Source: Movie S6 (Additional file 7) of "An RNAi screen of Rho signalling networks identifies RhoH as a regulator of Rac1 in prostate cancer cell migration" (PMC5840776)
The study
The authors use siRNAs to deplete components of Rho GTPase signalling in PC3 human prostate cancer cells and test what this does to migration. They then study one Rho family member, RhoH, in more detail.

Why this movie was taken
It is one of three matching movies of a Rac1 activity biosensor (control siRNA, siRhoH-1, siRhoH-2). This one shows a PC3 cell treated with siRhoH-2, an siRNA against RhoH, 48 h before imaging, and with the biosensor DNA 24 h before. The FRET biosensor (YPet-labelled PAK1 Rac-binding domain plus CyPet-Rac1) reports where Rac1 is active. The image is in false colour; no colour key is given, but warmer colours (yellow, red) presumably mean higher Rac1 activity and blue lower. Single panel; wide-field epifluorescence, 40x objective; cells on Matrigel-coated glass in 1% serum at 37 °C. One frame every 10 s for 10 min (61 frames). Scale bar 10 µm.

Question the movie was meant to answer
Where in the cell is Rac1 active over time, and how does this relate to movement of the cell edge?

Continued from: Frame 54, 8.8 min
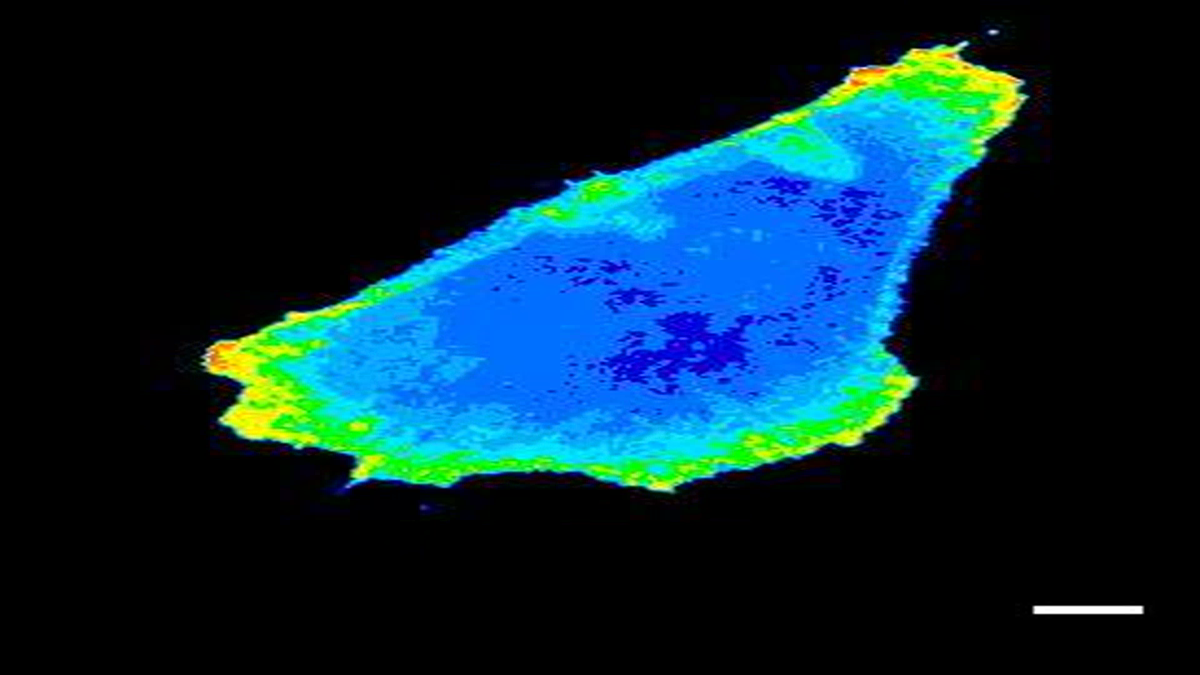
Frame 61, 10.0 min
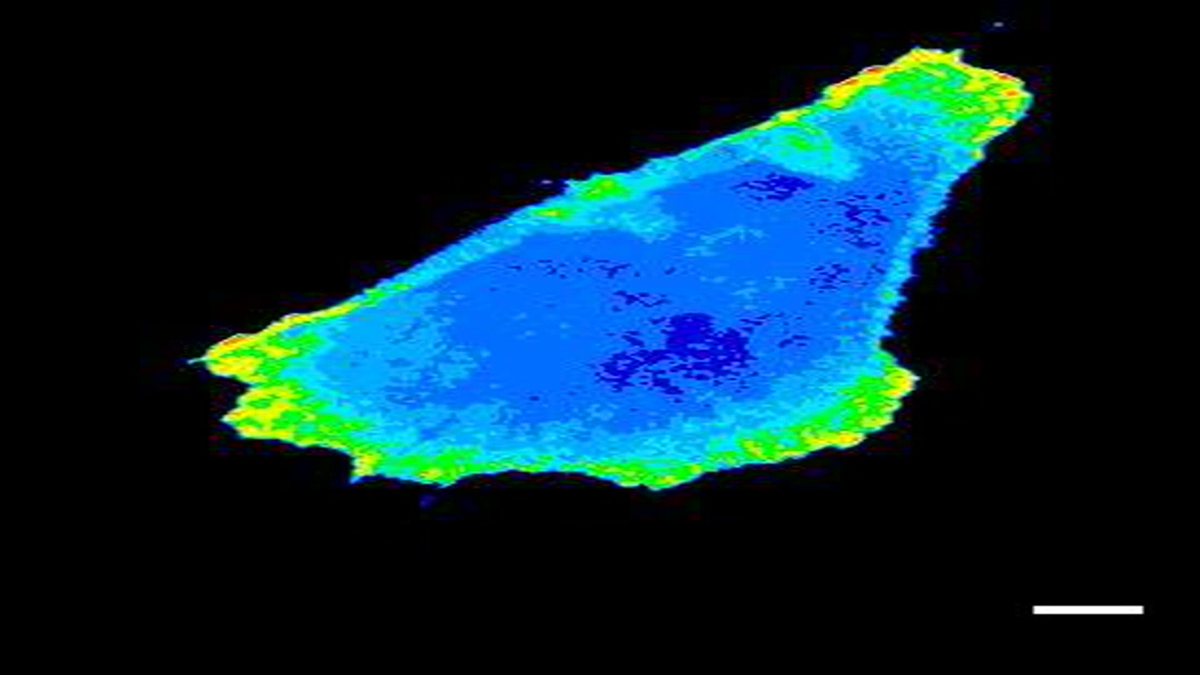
The cell ends with Rac1 still active at the same fronts, its push having shifted from one side of the narrow front to the other. The shoulder that was hottest cools and gives back most of its gain, about 0.5 µm, by 9.7 min. The opposite corner advances by nearly 1 µm, mostly by 9.3 min, fills its notch by 9.7 min, and has active spots along its rim; its activity rises with the advance, is highest at 9.3-9.5 min as the edge stops, and then falls. GTP-Rac1 there probably supports branched actin. The thin process at the tip pulls back by about 9.3 min.

The upper lobe puts out a hot point of about 1 µm at 9.0 min and half withdraws it within 10 s. Its tip then cools while a narrow spike of 1-2 µm grows by 10.0 min, again probably bundled actin. Tiny spikes roughen the straighter side, perhaps short filopodia or retraction fibres. The broad flank's small point blunts as it cools.

Over 10 min, local Rac1 activity rises and falls with edge movement but, on average round the margin, peaks some 10-20 s after the fastest advance, so it looks more like a companion of protrusion than a reliable forerunner. The control movie shows a similar lag, so nothing here ties it to RhoH loss.

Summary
GEFs load Rac1 with GTP at the membrane, where it promotes branched actin through WAVE and Arp2/3; GAPs switch it off. Here, a RhoH-depleted PC3 cell keeps Rac1 active in bands micrometres wide at three regions: the paired lobes, the broad flank and the narrow front. Its body stays low throughout.

The cell redistributes this activity over tens of seconds but barely changes position. The upper lobe extends a point by 1.3 min and pulls it in by 2.5 min. The lower lobe's tip advances at 3.3-4.0 min and its underside at 4.2-5.3 min; both then partly withdraw. The narrow front gains ground at 2.7-3.8 min and loses some by 4.8 min. One shoulder gains at 8.0-8.8 min and gives most of it back, while the opposite corner gains nearly 1 µm, mostly by 9.3 min. The abrupt dip at 6.2 min is probably a focus shift. By 10.0 min the margins are cooler and the body reads slightly higher; the edge also dims in the siRhoH-1 movie, so sensor drift could explain this. The picture is probably stretched along its scale bar, so sizes across that direction are minimum values.

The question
The movie answers this partly. It shows clearly where the ratio is high: at the lobes, broad flank and narrow front, less along the straighter sides (0.0, 4.8, 10.0 min). Activity and movement are linked, but modestly. Round the whole margin, activity correlates with edge speed (about 0.37) and typically peaks 10-20 s after the fastest advance. It rises with the push at the upper lobe (0.3-0.7 min), lower tip (3.3-4.0 min) and narrow front (2.7-3.7, 8.8-9.3 min). However, a hot corner withdraws before cooling (2.8-3.0 min), strong tips stand still (7.5 min), and the flank cools without withdrawing. Active Rac1 marks edges that can move but does not predict advance. Elsewhere, Rac activity tracked edge speed with little delay (PMC10724141), or rose before protrusion and dipped at top speed (PMC8942371). The control cell shows a similar lag but keeps Rac1 active mainly along one side and moves its edge more; both RhoH-depleted cells have it spread round several fronts. One cell per condition suggests, but cannot prove, that RhoH helps focus Rac1.

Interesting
1. Two active patches just inside the longer straight side stay in place for 10 min while cooling, the larger fading mostly at 7.5-9.2 min, though that edge hardly moves. They could be adhesions, dorsal ruffles or thickness effects. Confidence is high that they persist in place, low about their identity. Test with paxillin and actin markers, TIRF, and a sensor that cannot bind Rac1-GTP.

2. Rac1 activity peaks just after the fastest advance, in the control cell too. Active Rac1 might accumulate on newly built edge through actin or adhesion feedback, or a freshly thinned edge might raise the ratio. Confidence is moderate in the lag, low about its cause. Image faster with a non-binding sensor, inhibit Arp2/3, and activate Rac1 locally with light.

3. Most gains are partly lost within minutes, and strong activity often gives no advance, so adhesion or retrograde flow may limit protrusion. Confidence is moderate that gains are short-lived, low about the cause. Track actin flow and adhesions on different Matrigel densities, comparing edge speed with Rac1 in many control, siRhoH and RhoH-rescued cells.

